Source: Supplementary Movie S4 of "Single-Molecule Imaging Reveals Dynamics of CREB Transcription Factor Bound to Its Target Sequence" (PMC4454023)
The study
The authors use single-molecule fluorescence imaging, on DNA-coated glass and in nuclei of living mouse Neuro2a cells, to examine how the transcription factor CREB interacts with DNA containing its target sequence, CRE.

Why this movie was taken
It is one of several in vitro conditions compared (wild-type or mutant CREB, CRE or an unrelated sequence). By caption and file order, this one is human CREB carrying the L318/325V substitutions, which affect dimerization, on CRE-coated cover glass; no label in the frames confirms this. No cells are present. The protein is made by cell-free expression as a HaloTag fusion and labelled with the dye TMR; bright spots are TMR-labelled CREB at or near the glass surface. The DNA is not labelled. Single greyscale panel, TIRF microscopy, acquired at 10 frames per second and played in real time. No clock or scale bar is visible in the frames supplied.

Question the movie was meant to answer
How many spots of this mutant appear on the CRE-coated surface, where, and how long does each stay?

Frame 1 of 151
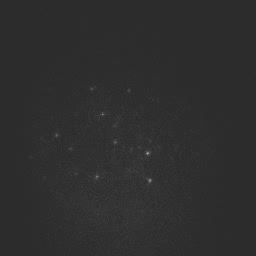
CREB is a bZIP transcription factor: its leucine zipper pairs two molecules into a dimer, and the adjoining basic regions grip the major groove of the CRE palindrome (TGACGTCA). In neurons, CREB at such sites recruits coactivators once it is phosphorylated. Here that system is reduced to HaloTag-CREB and CRE DNA on glass, presumably with the L318/325V mutant, whose zipper leucines are replaced by the smaller valine. This should weaken the hydrophobic zipper core, so the experiment probes how well CREB finds and holds CRE when pairing is compromised.

At this moment a sparse population of TMR-labelled CREB sits at the surface: about nine distinct spots, plus a few faint ones, scattered singly. Each is compact, so these molecules probably stayed nearly still during the exposure, whereas freely diffusing CREB would blur into the weak background haze. Two spots outshine the rest; they might be dimers carrying two dyes, but uneven illumination or small aggregates could do the same. Because the DNA is unlabelled, one frame cannot separate CRE-bound CREB from protein stuck to glass or held on nonspecific DNA. Residence times will help, although TMR bleaching or blinking can also end a spot.

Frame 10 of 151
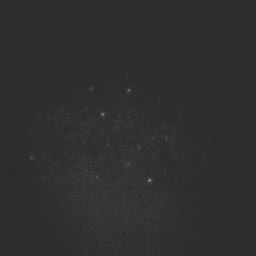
Over 0.3 s the CREB population splits into brief and longer-lived visitors; each 0.1 s exposure is shown for about three consecutive frames, so this interval holds only a few independent looks. At least four molecules present at the start, including one of the two brightest, are gone by the next exposure. Another appears by frame 2, holds its place through frame 9 and has almost vanished now, a stay of about 0.3 s. Meanwhile about five or six remain at fixed positions, including the other bright one, with some fluctuation in intensity.

The quick losses probably reflect weak contacts, either protein touching DNA nonspecifically or poorly paired CREB letting go; bleaching seems less likely for so many so soon, though blinking remains possible. The bright spot's rapid loss would fit a whole complex detaching, but a two-step fade could fall within one exposure. The steady molecules may be CRE-bound dimers that the mutant zipper still allows, or protein stuck to glass. New arrivals show that labelled CREB in solution still samples the surface.

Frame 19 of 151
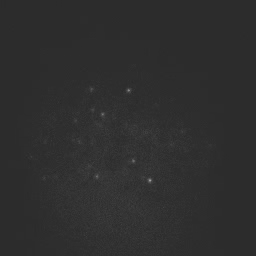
CREB keeps exchanging at the surface while a small, stable subset holds on. Five molecules occupy the same positions throughout these 0.3 s, including the brightest, so their contacts outlast this interval. Around them, shorter visits continue: one molecule appears for a single 0.1 s exposure and is gone, another does the same elsewhere, and a third has just landed near the brightest. The molecule at the far edge of the group fades early and is now barely detectable. Several faint, diffuse signals are probably CREB touching down briefly or passing close to the glass.

Arrivals roughly replace losses, so binding from solution appears near balance. One steady molecule dims and brightens twice in place, which suggests dye fluctuation or small movements in the evanescent field, although rapid rebinding is possible. A fade therefore need not mean departure. The split into short and long stays would fit weak nonspecific contacts alongside CRE-bound dimers, but protein stuck to the glass could also produce the long ones.

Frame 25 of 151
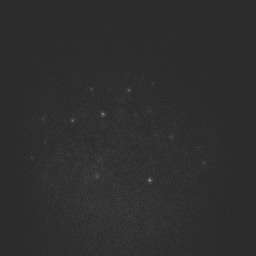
CREB keeps exchanging quickly around the same long-lived subset. All five steady molecules still occupy their positions, extending their apparent stays to about 0.8 s since frame 1, although one is now faint and diffuse and another has dimmed since frame 22. Because both remain detectable, dye fluctuation or movement within the evanescent field explains this at least as well as partial release.

The newcomer near the brightest molecule is gone by the next exposure, 0.1 s later. Two others land in the central area and leave again, each caught in only one exposure, while fresh signals appear toward the edges. Such short stays fit CREB that makes contact but fails to form a stable grip.

One site behaves differently: a faint, blurred signal left of the steady group becomes a compact, brighter spot by frame 25, displaced slightly. A loosely held molecule may have settled there, perhaps onto DNA, but a separate arrival nearby would look the same.

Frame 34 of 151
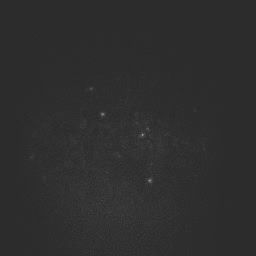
CREB's long-lived subset is thinning: by frame 34 only three of the five steady molecules remain clear, including the brightest. They have held since frame 1, about 1.1 s. The upper-edge molecule, already dimmer at frame 25, is lost by frame 28, and the lower-left one, still compact at frame 28, is lost by frame 31, each after roughly 0.9 s or more. Such losses could reflect CREB releasing CRE, but dye bleaching or a long blink would look the same.

The spot I suggested might have settled onto DNA is gone by frame 28, so it was not a lasting hold. New molecules land near the lower centre at frame 28 and leave by frame 31. A bright one then appears to the right and is replaced by another at a different place by frame 34, more likely separate visits than one molecule hopping. CREB still samples the surface, but fewer spots are visible than at frame 25, so arrivals and losses fluctuate with such small numbers. A faint molecule at the right edge stays about 0.3 s, so dimness does not always mean a fleeting contact.

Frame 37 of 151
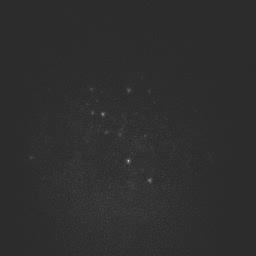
CREB lands in a small burst within a single 0.1 s exposure, bringing the population back up after the dip at frame 34. At least five signals appear: a bright, compact molecule at the lower centre, one beside a long-lived molecule, two fainter ones in the middle, and one at the upper edge. This last lies at the same place as the steady upper-edge molecule lost by frame 28, so after about 0.3 s of darkness either its dye has switched back on or another CREB has bound the same spot. TMR is known to switch repeatedly between bright and dark states (PMC11301680), which makes a blink likely. The other arrivals show that labelled CREB in solution is not used up, and the earlier thinning looks partly like chance fluctuation in small numbers.

The three steady molecules keep their positions, now 1.2 s since frame 1. The bright molecule that had arrived by frame 34 is gone, leaving only a faint, slightly displaced signal, so a strong, compact spot does not guarantee a lasting hold. Probably it detached, but bleaching or blinking remains possible. The new bright molecule, well away from it, is more likely a separate arrival than the same one hopping. Most newcomers are faint and blurred, fitting loose contact or CREB moving close to the glass.

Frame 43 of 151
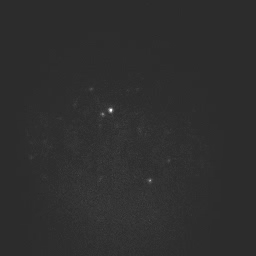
CREB's burst of arrivals has largely cleared while one site gains much more signal. The bright lower-centre newcomer is still strong at frame 40 and lost by frame 43, a stay of about 0.2 s. The upper-edge molecule fades almost completely, and the faint central ones are gone by frame 40, consistent with weak holds, although dye loss could end any of these signals.

Just beside a long-lived molecule, CREB appears weakly by frame 40 and by frame 43 is the brightest spot in view, at the same position. Each level is seen in one 0.1 s exposure, so the plainest reading is one landing partway through the first exposure. Its full brightness, two to three times that of neighbouring steady spots, could mean a dimer or small aggregate carrying several dyes. Alternatively, a second labelled CREB may have joined the first on the DNA; the bZIP protein cFos can bind DNA as monomer or dimer in vitro (PMC9364023). The rise alone cannot separate these.

The three steady molecules remain, now 1.4 s since frame 1, with the uppermost still the faintest.

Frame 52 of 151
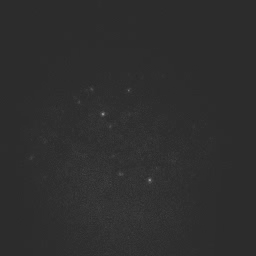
CREB at the site that brightened so sharply comes off quickly: by frame 46 its signal is about half and by frame 49 it is gone, a stay of only about 0.3 s. The weak-bright-weak-gone sequence is one 0.1 s exposure at each level. It therefore does not by itself show two CREB molecules joining and parting, because a single landing and a single departure, each partway through an exposure, would give the same trace. Its peak brightness still allows a dimer or small aggregate leaving whole, and a short-lived dimer would suit a zipper weakened by valine.

The neighbour persists, so whatever ended that visit was local. All three steady molecules remain, now 1.7 s since frame 1, and a weak signal at the far left edge also persists. At the upper edge, the molecule that had almost vanished at frame 43 is back at the same position by frame 46 and clearer by frame 52, so that dimming was not release. Elsewhere, faint central visitors still come and go, most caught in a single exposure, so brief sampling continues.

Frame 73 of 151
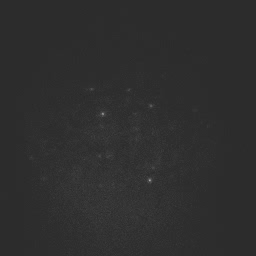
CREB's surface contacts now show holds between single-exposure touches and the oldest spots. At a lower-centre site, a weak signal at frame 52 becomes bright by frame 55, stays equally bright through frame 63 and is gone by frame 64. A bright phase of about 0.3 s fits mutant CREB gripping DNA for a while, perhaps at CRE, before letting go. The weak start, at about a third of full brightness, fits a landing partway through that exposure, though a loose contact settling or a separate arrival alongside would look similar.

The three steady molecules remain, now 2.4 s since frame 1. TMR can therefore stay lit that long here, unless these are multi-dye aggregates, which makes detachment or blinking likelier than bleaching for many short visits. The upper-edge molecule dims at frames 55–60, then recovers in place and persists, modestly supporting a firmer hold. Other visitors still turn over: one brightens upper left and is gone by frame 58, and a bright one to the right at frame 61 has almost faded by frame 64. Few spots remain then, before another lands nearby by frame 73.

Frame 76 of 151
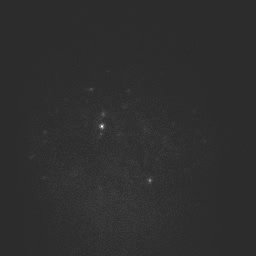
CREB concentrates a strong new signal at one site within 0.1 s: a compact spot, the brightest in view at frame 76, appears just below a molecule already bound on the left. That position held only a barely detectable haze at frame 73, so a loose contact may have firmed up, or a second labelled CREB may have joined. Without a visible step, a direct landing by a dimer or small aggregate is at least as plausible. The molecule above dims yet keeps its place, so the newcomer is probably a separate arrival, not that molecule hopping.

Elsewhere CREB mostly lets go or dims. The compact molecule on the right, the arrival noted at frame 73, is gone after a single exposure, about 0.1 s, and the faint central pair has also cleared. The upper-edge molecule is weak again, though its earlier recovery argues against calling this release. The lower-right molecule holds its place and most of its signal, consistent with a lasting contact.

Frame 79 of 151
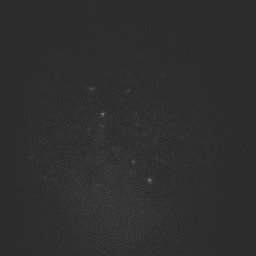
CREB's brightest contact proves one of its shortest. The molecule that lit up at frame 76 is gone by frame 79, leaving only a trace of haze, so it was caught in a single exposure, about 0.1 s. This weakens my suggestion that a loose contact had firmed up there. If the extra brightness came from two dyes, a dimer leaving whole would explain the loss more simply than both dyes bleaching within 0.1 s. Steps faster than one exposure would be missed, and a small aggregate letting go would look the same.

The molecule just above brightens again in place, so its earlier dimming was not release. Dye fluctuation or movement in the evanescent field is more likely. The lower-right and upper-left molecules also hold, and the upper-edge one is still weakly present. Meanwhile a new, modest but compact CREB lands near the lower-right molecule, so sampling from solution continues.

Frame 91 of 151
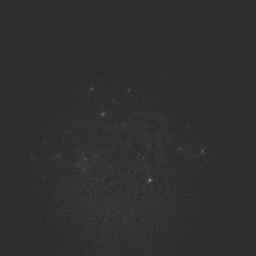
CREB's long-lived and fleeting contacts now separate more sharply. The three steady molecules hold their places, now 3.0 s since frame 1, and the upper-edge molecule sharpens by frame 88, so it has stayed about 1.8 s since it relit at frame 37, despite its dim spells. Every visitor that can be followed is much briefer. The arrival near the lower-right molecule is gone by frame 82, after one exposure. Another lands compactly at left centre by frame 82, is weak and blurred in the next exposure and is gone by frame 88, either a grip loosening or a departure partway through that exposure.

At frame 89 little besides the persistent molecules is clear, then faint signals return at left centre and a compact CREB lands at the right by frame 91. Solution CREB still samples the surface, but apart from the upper-edge molecule, few arrivals have become lasting. The short stays probably represent the mutant's usual weak contacts. The study's movie of CREB on an unrelated sequence also shows many brief spots and one that lasts, so neither kind of stay marks CRE by itself: the oldest spots could be stuck to glass or aggregated, and rare stable CRE-bound dimers remain possible.

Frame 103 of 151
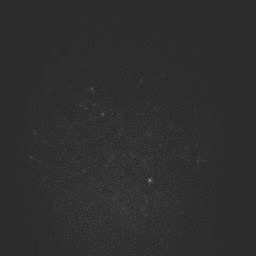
CREB's upper-edge contact now seems to end: the molecule weakens at frame 94, recovers in place at frame 97 and is gone from frame 100 on. Its stay of about 2 s since frame 37, or 3.2 s since frame 1 if the gap at frames 28–34 was a blink, puts it between the brief visitors and the oldest spots, so calling it lasting was premature. Release of a CRE-bound dimer would fit, but bleaching or another long dim spell cannot be excluded. A faint signal nearby at frame 103 is displaced, so it is probably another molecule.

The three steady molecules persist, now 3.4 s since frame 1, although the middle one is much dimmer at frame 103. Around them, short sampling continues. The compact arrival at the right lasts through frame 95 and is lost by frame 97, a stay of about 0.2 s, so landing compactly did not secure a long hold. A left-side visitor at frame 97 and one at lower centre at frame 101 are each caught in a single exposure. Two right-of-centre spots at frames 97 and 101 lie apart, so separate landings are likelier than one molecule sliding or hopping.

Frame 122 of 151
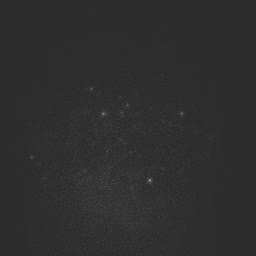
CREB makes one new contact that outlasts most visits, while the oldest spots stay put. On the right, a molecule absent at frame 110 is bright and compact by frame 113 and still holds its position at frame 122, at least 0.3 s so far. It has dimmed since landing, but earlier dim spells that recovered in place mean this need not be a loosening grip. It may be an intermediate hold on DNA, perhaps at CRE, though brief glass sticking would look the same.

The three steady molecules now reach 4.0 s since frame 1. The middle one is bright again by frame 106, so its dimming at frame 103 was not a lasting loss. The weak far-left molecule also fluctuates in place, so a fourth long-lived contact may have been undercounted.

Short sampling continues: a compact central CREB seen at frame 119 is gone by frame 122, a stay of about 0.1 s, as two fainter ones appear beside the middle steady molecule.

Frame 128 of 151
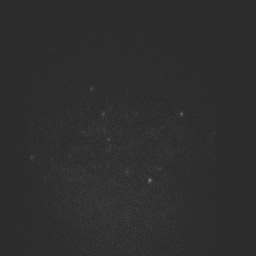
CREB's contact on the right keeps its hold, lengthening the rare intermediate class. The molecule that landed by frame 113 is still compact at the same position, a stay of at least 0.5 s, so its earlier dimming was not the start of release. A CRE-bound dimer that the mutant zipper still permits would fit, as would sticking to the glass.

Around it, labelled CREB turns over quickly. The two faint molecules beside the middle steady one are gone by frame 125. Three others appear then, one just below the right-hand molecule, and all are gone by frame 128, each caught in a single 0.1 s exposure. New arrivals at the centre and lower centre lie well apart from them, so fresh landings are likelier than hops.

The three steady molecules reach 4.2 s since frame 1, and the weak far-left one also persists. The middle one is much dimmer again; because it recovered from the same state at frame 103, this is not yet evidence of release.

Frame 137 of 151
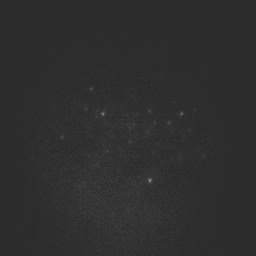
CREB arrives in another burst, but its touchdowns remain mostly brief. A compact molecule lands left of the middle steady one by frame 131, is much weaker in the next exposure at frame 134 and is gone by frame 137, a stay of about 0.1–0.2 s. Two signals appear side by side at the lower centre at frame 134 and are both gone by frame 137, after one exposure. Because they are resolved as separate, they cannot be two partners of one dimer, which would sit nanometres apart. Two independent landings, or one molecule shifting during the exposure, fit better.

The middle steady molecule recovers in place by frame 131, so its dimming again was not release. The three steady molecules reach 4.5 s since frame 1, and the right-hand contact at least 0.8 s. A newcomer just below and left of that contact lasts from frame 134 through 137, while several faint ones gather nearby. The far-left molecule is now barely detectable, which could be release, bleaching or another dim spell.

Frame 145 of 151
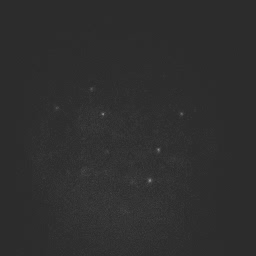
CREB's latest burst of arrivals clears within 0.1 s, so crowding at the surface again does not turn into lasting binding. By frame 140 the newcomer beside the right-hand contact is gone after about 0.2 s, along with most of the faint signals around it. Losing so many at once fits weak touches letting go better than bleaching. A faint central visitor at frame 140 is also lost by frame 143.

Solution CREB then lands in two new places at frame 143: a bright, compact molecule to the right, above the lowest steady one, and a dimmer one at the upper left. Frames 143 to 145 show the same exposure, so it is too soon to class their holds.

The three steady molecules reach 4.8 s since frame 1, and the right-hand contact at least 1.0 s, though dimmer, which alone does not show release. One faint central molecule also keeps its place throughout this interval, about 0.3 s, so weak signal again need not mean a fleeting contact. The far-left molecule does not clearly recover.

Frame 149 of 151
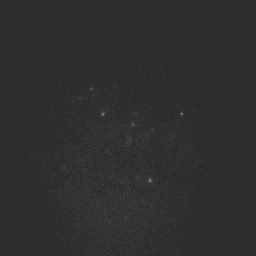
CREB's two newest contacts both prove brief, so landing as a bright, compact spot again fails to predict a long hold. The dim upper-left molecule is gone by frame 146, after one exposure of about 0.1 s. The bright one above the lowest steady molecule is still strong then, but is lost by frame 149, a stay of about 0.2 s. Its neighbours keep their signal, so the loss is local: probably mutant CREB letting go, although bleaching or blinking could end one spot this way. A blurred signal then appears at the centre with fainter patches nearby, fitting loose contact or CREB passing close to the glass.

The right-hand contact brightens again in place, so its dimming was not release, and its hold reaches at least 1.2 s. The three steady molecules reach 4.9 s since frame 1. Near the movie's end, brief sampling still dominates turnover, while the rare long holds could be CRE-bound dimers or protein stuck to glass.

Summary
CREB normally pairs through its leucine zipper so that two basic regions grip CRE. Here the presumed L318/325V mutant, with a weakened zipper, samples CRE-coated glass from solution. Each exposure is shown for about three frames, so at 10 exposures per second the 151 frames cover about 5 s. About nine clear spots at frame 1 fall quickly, with at least four lost by the next exposure. Thereafter arrivals and losses fluctuate around a small number, with bursts near frames 37 and 134–137. About three quarters of clear visits are caught in a single 0.1 s exposure. Some holds are longer: about 0.3 s at the lower centre (frames 55–63), about 1 s at the lower left (frames 1–28), about 2 s at the upper edge (frames 37–97, with the same spot also lit at frames 1–25), and at least 1.2 s on the right (frames 113–149). Three molecules keep fixed positions for the whole 5 s. Brief stays probably reflect weak contacts. Long ones could be CRE-bound dimers, glass-stuck protein or aggregates, and dye loss could shorten apparent stays.

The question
At any moment roughly three to nine clear spots are visible, plus faint ones: nine at frame 1, and about four clear ones plus a blurred central signal at frame 149. They lie singly across the illuminated area, without obvious clustering. Most visits last about 0.1 s (for example, frames 76 and 119), a few last 0.2–0.3 s, fewer still last 1–3 s, and three span the movie, so their stays are minimum values.

The study's companion movies give the comparison. Counted the same way, wild-type CREB on CRE shows about 60 clear spots at once, with 63 sites lit throughout. This mutant averages about four, with three sites lit throughout; wild-type CREB on the unrelated κB sequence averages about five, with one, and R301L CREB on CRE about four, with two. The mutant thus looks like the background without a proper CRE match, as expected if stable binding needs an intact zipper. This holds only if protein concentration, DNA density and illumination were similar, and it is one movie per condition. Because unlabelled DNA hides the sites, and the controls also keep a few lasting spots, the mutant's three oldest spots cannot be assigned to CRE.

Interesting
1. The upper-edge spot goes dark at frames 28–34 (about 0.3 s) and returns at the same place, well within a spot's width. A TMR blink is the simplest reading, since TMR switches repeatedly between bright and dark states (PMC11301680); CREB rebinding one DNA molecule or a sticky patch would look the same. Confidence is high for the same site and low for the cause. A non-blinking dye and mapped DNA would test it.

2. Two visitors, at frames 43 and 76, are two or more times brighter than their steady neighbours yet leave within about 0.1–0.3 s. They could be dimers or small aggregates detaching whole. The weak-bright-weak trace over frames 40–48 is one exposure per level, so it does not establish two molecules pairing and parting. Confidence is low. Two-dye labelling and faster imaging, with wild-type and unpaired controls, would test it.

3. Most of the many sites occupied by wild-type CREB on CRE stay lit for 5 s, so bleaching is probably too slow to explain the mutant's 0.1 s visits if the laser power was the same. Those visits then mostly report CREB letting go, or blinking, and neither brightness nor compactness predicts their length. Confidence is moderate. Fitting many dwell times, varying laser power and adding unlabelled CRE competitor would help separate nonspecific, CRE-bound and glass-stuck states.

